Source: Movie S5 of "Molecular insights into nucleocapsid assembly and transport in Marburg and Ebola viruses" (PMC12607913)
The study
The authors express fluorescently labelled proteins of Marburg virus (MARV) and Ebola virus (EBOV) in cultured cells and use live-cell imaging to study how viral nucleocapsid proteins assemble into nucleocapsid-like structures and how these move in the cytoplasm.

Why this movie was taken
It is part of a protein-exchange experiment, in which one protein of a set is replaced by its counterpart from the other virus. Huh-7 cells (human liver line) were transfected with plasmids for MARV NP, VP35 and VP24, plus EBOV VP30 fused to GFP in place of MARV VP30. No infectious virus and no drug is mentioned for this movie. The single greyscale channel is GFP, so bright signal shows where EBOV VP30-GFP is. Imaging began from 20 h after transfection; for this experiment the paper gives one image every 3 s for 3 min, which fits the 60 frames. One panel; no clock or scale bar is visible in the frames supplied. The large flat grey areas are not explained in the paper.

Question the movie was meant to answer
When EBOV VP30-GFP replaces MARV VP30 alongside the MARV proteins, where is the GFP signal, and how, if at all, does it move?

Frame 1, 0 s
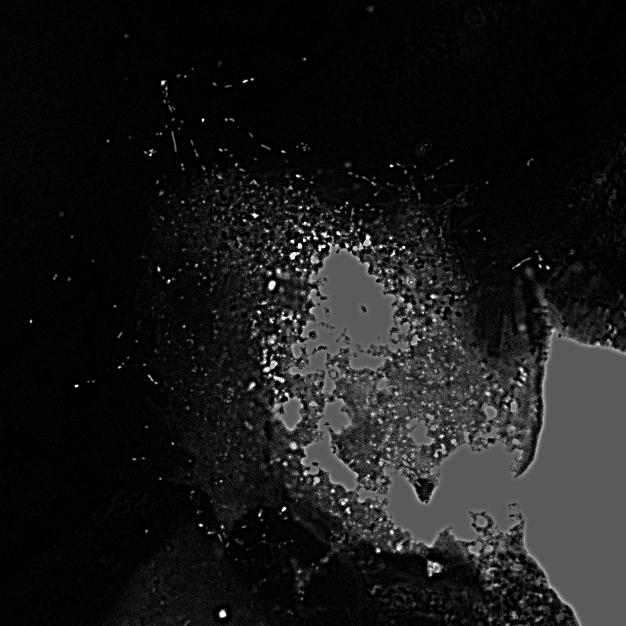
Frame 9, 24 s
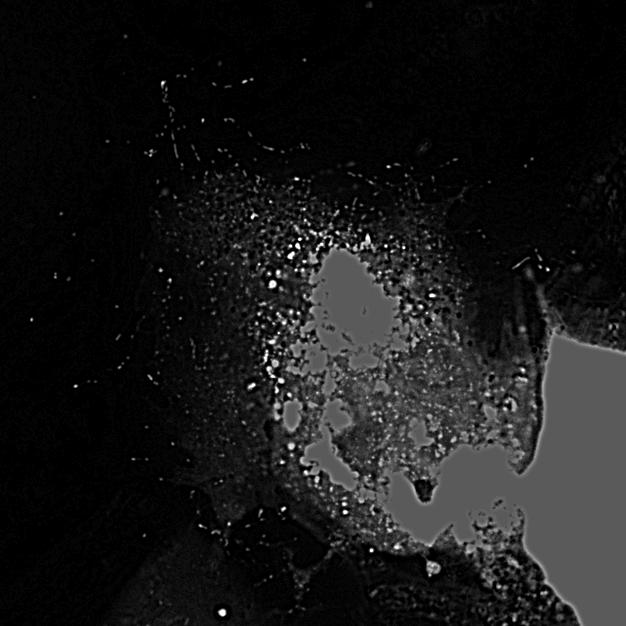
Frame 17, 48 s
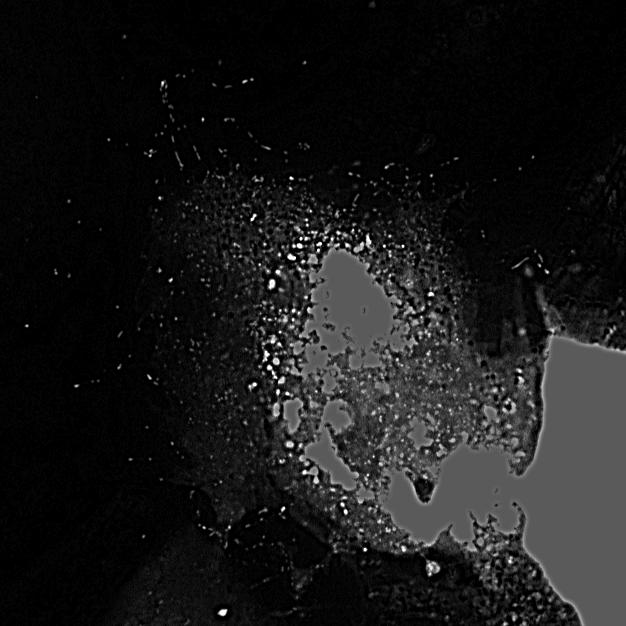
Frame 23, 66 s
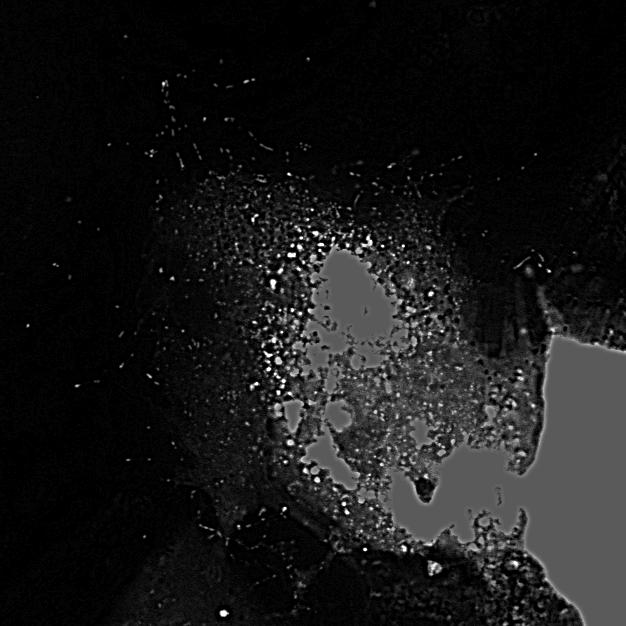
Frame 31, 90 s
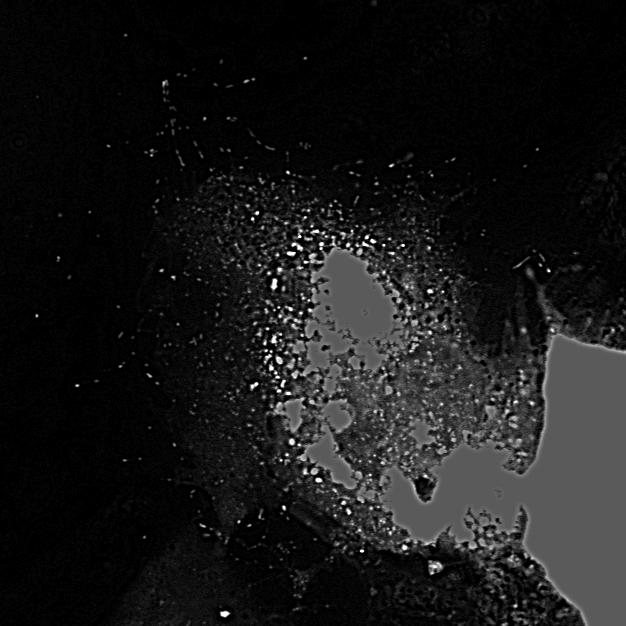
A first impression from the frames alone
A VP30-GFP rod shuttles on one line while a second particle passes the parked rod the opposite way. Seen: the short rod reverses near 36, 78 and 111 s without leaving its line. From about 111 to 153 s a dot leaves its inner end, passes alongside the parked longer rod and reaches the fixed dot beyond. Known from other work: filovirus nucleocapsid-like structures make long directed runs on polymerizing actin. Inference: repeated reversal with two-way traffic is not the simple one-way propulsion usually pictured. It may be one-dimensional diffusion of a confined rod, two opposing drives, or passage over different faces of one protrusion. Stretching of the whole protrusion cannot explain opposite motions beside fixed dots.

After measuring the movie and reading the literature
One rod reverses while a dot passes it
On one thin line at the edge of one cell, one Marburg/Ebola nucleocapsid-like rod makes slow, persistent runs and turns round three times, while a single faint dot appears to travel inward along the same line past it; what drives either is untested.

Two things are not tested here and limit everything below: the dot cannot be identified through a roughly 21 s overlap with the rod, and this line has no actin label, membrane label or inhibitor.

What is seen comes from one line in one cell. A short VP30-GFP rod forms one continuous kymograph trace and runs inward, outward, inward and outward again, turning at about 36-42, 81 and 111 s. Its runs fit 0.18-0.41 px/s, about 26-59 nm/s using the Fig. 4A bar and 3 s frames. Single steps do change sign within runs, but the mean squared displacement exponent (1.63) exceeds the 99.9th percentile (1.48) of the same steps shuffled. Free one-dimensional diffusion is therefore a poor account of this rod, with the caution that it was picked after being seen.

The dot does not begin at the rod. A faint dot is already moving inward farther out at 60 s, passes a stationary dot at 84-87 s, merges with the rod at about 93 s and leaves its inner end at 117 s, within a pixel of the position its earlier speed predicts. It then travels along the parked longer rod to the inner dot at 153 s. Its later speed is lower (0.58 against 0.77 px/s), its early positions were picked in windows set by eye, and a broader search jumped to neighbours. One dot throughout is likely, not proven. From 114 s the rod and dot move oppositely beside stationary dots, so drift or stretching cannot explain it. One bundle or two is below resolution.

Other movies support opposite traffic, not reversal. Lines in S3 (nocodazole) show crossing streaks and S6 slow opposite drifts, both by eye; the apparent S3 reversal passes through a crossing. In cytochalasin D (S4) no tracked spot moved more than 6 px in 14 steps, against 8.5% in S3 but only 1.9% in S6, so my test adds little to the paper's own actin result. Actin-based carriage both ways is the best account, at about 60%; tail switching, motors against flow, and antiparallel bundles stay open.

Fig. 4, the figure of this experiment, is a projection and hides direction; text, Fig. 3 and supplementary legends do not describe this. Bidirectional nucleocapsid movement in nanotube-like bridges is already in print. What remains is one rod's repeated reversals and one apparent passing event. Two older primary papers could not be opened. Frame timing conflicts within the paper, so speeds could be 1.5 times higher.

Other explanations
1. Two closely apposed protrusions or bundles moving oppositely (about 25%; overlaps with the best account). For: near s=40 two objects lie side by side; no membrane marker. Against: the rod itself changes direction while its lateral centre stays within about 1 px.

2. Identity exchange: the dot that enters the rod stays and another leaves, or the rod sheds one at 111 s, the reader's version (about 15%). For: the overlap lasts about 21 s; speed differs before and after (0.77 and 0.58 px/s). Against: exit within 1 px of the pre-rod prediction; rod length unchanged afterwards.

3. One-dimensional diffusion of a confined rod (about 5%). Against: MSD exponent above the shuffled-step null; step autocorrelation 0.43, 0.54, 0.27 at lags 1-3. The test is post hoc on one rod.

4. Stage drift, focus or whole-protrusion stretching (under 3%). Against: opposite motions beside stationary dots.

5. Retrograde actin flow alone: could carry the inward dot, not the outward rod runs.

6. Particles on the outside of the membrane: not excluded.

Percentages are judgements and not exclusive.

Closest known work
Nearest: PMC12428937 (passages read): EBOV nucleocapsids move bidirectionally between cells through tunnelling-nanotube-like bridges. Same: two-way traffic in thin connections. Left as new: three reversals of one rod and one apparent passing event, with run speeds, in a cell without other viral plasmids named; the passages read give neither. 

PMC6923871 (passages read): MARV NCLS speeds 10-500 nm/s, mean 167; cites 132 +/- 59 nm/s inside filopodia; direction varies for unclear reasons. No reversals in the passages read.

PMC7407605 (passages read): EBOV NCLSs with pulsing Arp2/3 actin tails; straightness analysed. No two-way traffic on one line in the passages read.

PMC9333320 (review, passages read): one-ended tails, possible motor-dependent movement, myosin 10 proposed in filopodia, VP40 enhances NCLS entry to filopodia.

PMC4199773 and PMC12886712 (passages read): filopodial recruitment and IQGAP; no reversals found.

PMC2518865 (abstract opening only): papillomavirus retrograde transport on protrusions.

Two identifiers tried from memory for primary transport papers were not in the open collection; those papers remain unchecked.

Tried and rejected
Drift and frame jumps (registered; cannot give opposite motion). Diffusion (MSD and shuffled steps; one rod, post hoc). Dot born at the rod's inner end (a dot arrives from farther out). First faint dot (18-27 s): exit not above the rod edges, not claimed. Passing on a different face: offset of order 1 px, not claimed. Control on the dot at s=39 failed; s=86 used. Broad peak search for the dot jumped to neighbours before 93 s. S3 ridge following jumped between traces ('in2' merged with 'rev bright'), so S3 reversals and speeds are not claimed. Displacement test separated S4 from S3 but hardly from S6 (0%, 8.5%, 1.9%; medians 1.41, 2.0, 1.41 px), so it is weak support for actin.

